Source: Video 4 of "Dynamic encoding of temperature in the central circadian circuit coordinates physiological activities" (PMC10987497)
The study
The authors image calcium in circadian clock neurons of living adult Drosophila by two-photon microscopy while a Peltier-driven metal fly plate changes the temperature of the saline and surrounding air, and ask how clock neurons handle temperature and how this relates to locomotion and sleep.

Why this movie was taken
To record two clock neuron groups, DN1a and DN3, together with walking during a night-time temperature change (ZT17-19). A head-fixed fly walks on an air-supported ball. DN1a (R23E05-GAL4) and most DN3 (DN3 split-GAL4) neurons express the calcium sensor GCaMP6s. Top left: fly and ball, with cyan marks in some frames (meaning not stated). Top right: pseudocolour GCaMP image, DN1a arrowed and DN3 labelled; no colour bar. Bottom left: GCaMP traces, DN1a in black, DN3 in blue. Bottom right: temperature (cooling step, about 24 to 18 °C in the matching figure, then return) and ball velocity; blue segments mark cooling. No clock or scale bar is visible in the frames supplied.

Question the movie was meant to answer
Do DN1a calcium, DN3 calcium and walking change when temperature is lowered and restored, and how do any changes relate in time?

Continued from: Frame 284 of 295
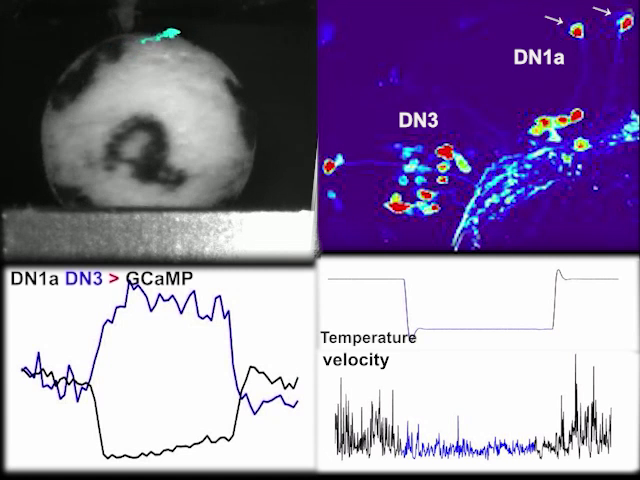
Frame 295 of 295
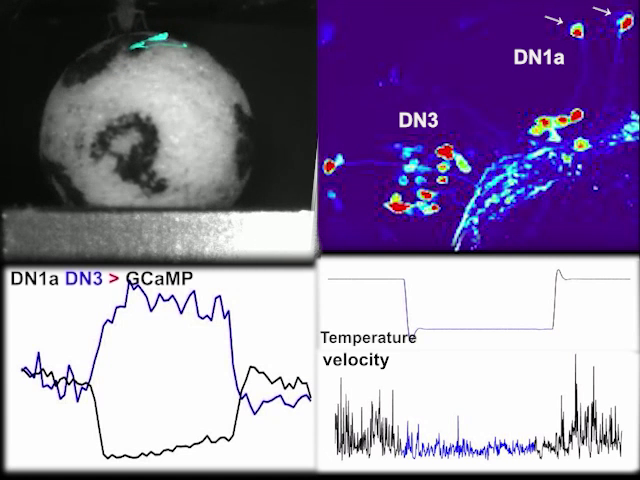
DN1a and DN3 end the record close together in the warm, so the separation imposed by cold has gone. The remaining gap closes because DN1a calcium falls to its lowest warm value, slightly below its pre-cooling level, while DN3 only wobbles near the low edge of its earlier warm range. The narrowing is therefore not DN3 finishing its recovery. The DN1a soma nearer DN3 loses a little GCaMP6s signal at the same time, while its partner does not change, so the late drop may come from one cell. With temperature flat, it is probably fluctuating network input, noise or slight focal drift.

The fly keeps moving intermittently: it pauses, abruptly turns the ball to a different face, brings the ring-shaped mark back, then shifts it slowly. Velocity stays modest, so vigorous walking has not returned, yet DN1a falls without full quiescence.

Across this trial, cold reversibly suppressed DN1a and raised DN3, while sustained walking returned shortly after the calcium reversal. That order fits an influence of clock neurons on walking, but the lag is short and one fly cannot establish causation.

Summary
DN1a and DN3 clock neurons carry opposite calcium signals when a night-time fly is cooled. No clock is shown, so times are frames. In the warm (1-75), the fly walks in bursts; DN3 calcium fluctuates spontaneously, while DN1a varies less. Temperature falls from 76, and by 86 DN1a has dropped sharply and DN3 has begun to rise. By 126, DN1a sits at a floor, DN3 has climbed in steps to its peak and walking has nearly stopped. Through 137-216, temperature is constant: DN3 stays high but variable, DN1a regains about a quarter of its loss and the fly remains quiescent, after one brief fast movement (127). By 253, rewarming has restored DN1a, collapsed DN3 and been followed by walking bursts. By 295, both groups lie near their warm levels and the fly still moves intermittently. In other work, low temperature inhibits DN1a, which receive cold signals from thermosensory projection neurons (PMC12361518, PMC11611155); this probably acts here, while DN3 receive cold-driven excitation or lose inhibition.

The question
The movie answers clearly for calcium and partly for walking. DN1a calcium falls and DN3 calcium rises during cooling (86, 126), both changes persist through steady cold (137-216), and both reverse on rewarming (253, 295). The study's companion warming movie shows the opposite signs, which argues against bleaching or a one-way drift. Walking is low in the cold and returns afterwards. Its speed had already sagged before temperature fell, but the fly still turned the ball in bouts as cooling began (78-86), and lasting stillness came only then; cold may have deepened a lull. On rewarming, calcium reverses at 217-220, the ball first jumps at 226 and turns continually from 230. This lag is short. The traces align only to within a few frames, since DN3 falls about one calcium sample before plotted temperature rises, and the velocity trace ends its cooling marking about 14 frames earlier than temperature rises. Neither group follows individual bursts (46, 265, 283). One fly cannot show causation or distinguish sleep from quiet wakefulness.

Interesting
First, DN1a calcium creeps upward during constant cold (137-216). This could mean fading inhibition or adjustment within DN1a. I am fairly sure of the rise in the trace, unsure of its cause; the two somata do not brighten equally, so focal drift is possible. Longer cold steps with a calcium-insensitive reference label, plus imaging of the cold projection neurons, would test this.

Second, DN3 may not respond uniformly. Several weaker somata brighten in the cold and keep about half of that increase at the end (1, 295), although the DN3 trace has fallen to its low warm range. They could form a subset with lasting cold responses. Confidence is low: they brighten in one step as the fibre band dims (83), and the band never recovers, which suggests a lasting focus shift, and the strongest cells may saturate the display. Volumetric, cell-by-cell traces would test it.

Third, rewarming transiently leaves DN1a high and DN3 low, and the strongest walking peaks follow (about 247, 267). This could be rebound or a response to the warm overshoot. Confidence is moderate for calcium, low for walking. Repeated trials without overshoot, and with DN1a or DN3 silenced, would separate these.

